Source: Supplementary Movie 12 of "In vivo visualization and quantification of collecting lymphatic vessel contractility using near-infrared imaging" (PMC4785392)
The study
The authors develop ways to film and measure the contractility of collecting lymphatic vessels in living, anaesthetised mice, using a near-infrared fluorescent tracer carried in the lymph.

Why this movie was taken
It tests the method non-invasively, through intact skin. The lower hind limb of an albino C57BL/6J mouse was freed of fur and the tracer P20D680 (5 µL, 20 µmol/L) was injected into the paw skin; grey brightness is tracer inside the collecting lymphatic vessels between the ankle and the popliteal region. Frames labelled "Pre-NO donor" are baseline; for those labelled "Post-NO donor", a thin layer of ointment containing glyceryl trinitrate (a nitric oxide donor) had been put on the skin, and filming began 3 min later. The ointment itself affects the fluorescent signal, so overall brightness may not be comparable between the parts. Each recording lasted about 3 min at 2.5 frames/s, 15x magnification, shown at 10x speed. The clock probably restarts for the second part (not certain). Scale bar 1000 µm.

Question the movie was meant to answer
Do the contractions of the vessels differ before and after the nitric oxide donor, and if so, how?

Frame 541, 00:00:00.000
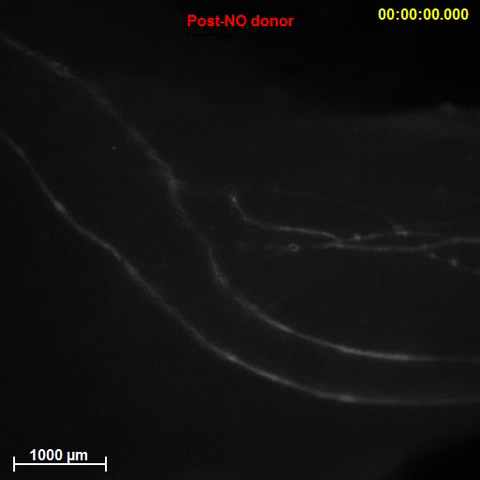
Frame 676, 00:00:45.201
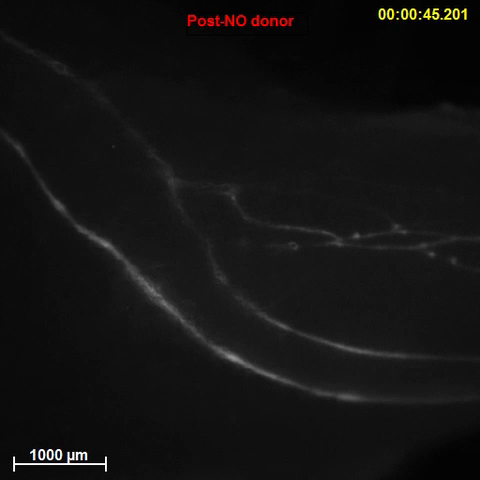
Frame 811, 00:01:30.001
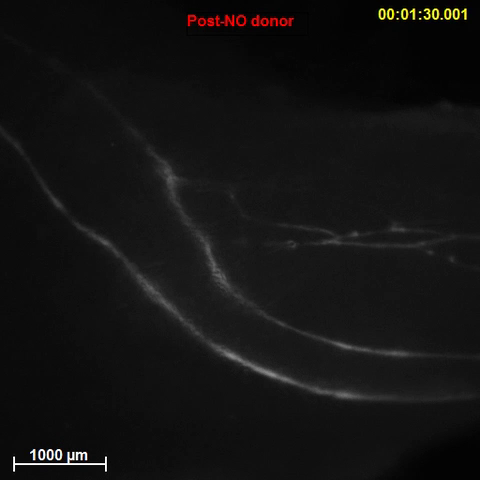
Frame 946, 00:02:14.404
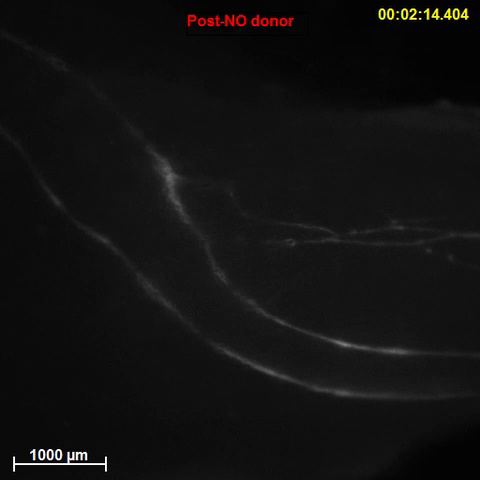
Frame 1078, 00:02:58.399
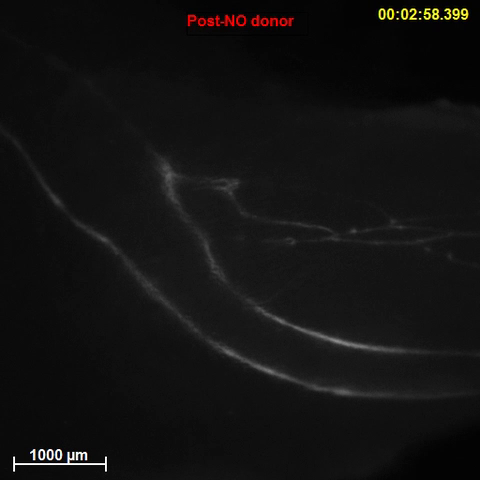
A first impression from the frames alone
Long pauses look like dropped beats, with partial conduction failures. Seen: most beats are about 7 s apart, but some gaps are 11 to 16 s. After the wave at 159 s the curved stretch refills near 166 s, about when the next beat was due, yet no contraction follows until 175 s. That beat, and those near 58 and 63 s, barely fill the vessel beyond. Inference: upstream delivery or a pacemaker may keep time while excitation fails to fire or to pass a junction, like intermittent block in the heart. The alternative is a pacemaker that simply becomes irregular.

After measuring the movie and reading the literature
Lymph vessel fills, waits, then beats out of order
In one mouse leg lymph vessel under a nitric oxide ointment, the longest of four pauses held a load of lymph that arrived near the time of the next beat and sat for about 8 seconds without a visible contraction, and in at least two of three weak beats the downstream stretch seems to have emptied early rather than failed to contract.

Collecting lymphatics push lymph by waves of muscle contraction across one-way valves. The first reader saw long pauses under a nitric oxide donor, compared them with dropped heartbeats, and thought three beats failed to pass a junction. What can be said concerns one vessel in one mouse.

The idea of dropped beats from a steady clock fails its own test. Of 22 intervals, 18 lie near 6.8 s and four are long, at 1.40, 1.72, 1.72 and 2.32 times that. Only one of the four long gaps holds a refill near the time of the next beat; the others stay empty, fill slowly, or fill at once and wait.

That one event is real. After the beat at 158.7 s the curved stretch fills in a single step near 166 s and is then still until about 173 s. Most sites change by about 1 count or less, against 13-29 in ordinary beats; only the far downstream edge is undecided. Neighbouring tissue does not move. In this vessel 24 of 27 refills are followed by a contraction within 3.3 s, and this is the largest exception. Deliveries before and after it come 8 s apart, which suggests an upstream beat kept time. But the inner vessel beside it waits more than 4 s after 12 of 20 refills, so filling and waiting may be ordinary. The upstream source is out of view. I give a beat that did not conduct 0.35.

The weak beats read differently from the first account. At 58.8 and 174.5 s the downstream stretch empties from its resting level while the vessel behind it swells. Over 32 choices of region its emptying comes first in 88% and 75%, against none in 18 of the other 20 beats. The third weak beat, at 63.8 s, is nearly synchronous, and an ordinary-looking beat at 45.2 s is equally unclear. So two of 23 beats probably had an early downstream contraction that kept lymph out. The shut valve and the muscle firing are inferred.

The donor cannot be blamed. Order was looser before it, and a vehicle-treated flank vessel also pauses. No control-ointment movie is published.

The paper reports slower, larger beats and shows one region's trace; it does not discuss pauses or order. Isolated vessels are known to reverse direction with small pressure changes and to stop waves partway, partly through nitric oxide, and to shift their origin with downstream pressure. This is a small in vivo case of that. Fast calcium imaging on both sides of the supposed valve would settle it.

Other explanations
(1) Irregular pacemaker with ordinary waiting after filling, no block. For: ratios 1.40, 1.72, 1.72, 2.32; three of four gaps lack a late refill; 12 of 20 inner-vessel refills wait over 4 s. Against: the 8 s spacing of four deliveries. 0.5 for the 166 s event, 0.75 for the other three gaps. (2) Passive refill by valve opening or outside compression: 0.15; for, a flat step; against, timing. (3) Failed conduction into the vessel beyond: 0.2; for, little brightening there; against, its emptying at 58.8 and 174.5 s. (4) Movement, focus or ointment artefact: below 0.05. (5) Donor as cause: cannot tell. Before it, order was looser, not tighter (150 to 80 lag median 0.0 s, IQR -0.7 to 0.9); the pre-donor outer vessel also has 6 of 33 refills with waits over 4 s, though small beats may have been missed; no control-ointment movie is published.

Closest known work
Nearest: PMC12148206 (opened; rat mesenteric, ex vivo): conduction switches direction, pressure steps as small as 0.2 cmH2O can reverse it, and imposed flow, largely through NO, stops many waves before the end. PMC7600536 (opened; mouse vessels incl. popliteal, ex vivo): at most two pacemaking sites in control vessels, downstream pressure and connexin 45 loss change their number and switching. Left as new: two beats with this order seen in vivo through skin under a donor, and one refill without a prompt beat; no new principle. PMC8503619 and PMC6456495: abstracts only, more distant.

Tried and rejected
Whole-multiple dropped beats. Refill near the due time in every gap: 1 of 4. The refill without a beat as a unique event: the inner vessel does it routinely. All three weak beats reversed: narrowed to two after the region test. Vessel width: too coarse at 15x. First falling-edge detector missed weak beats. Lag statistics through x=210 after the donor: unreliable, 42 to 43 events for 23 beats. Movie 2 beats: noise.

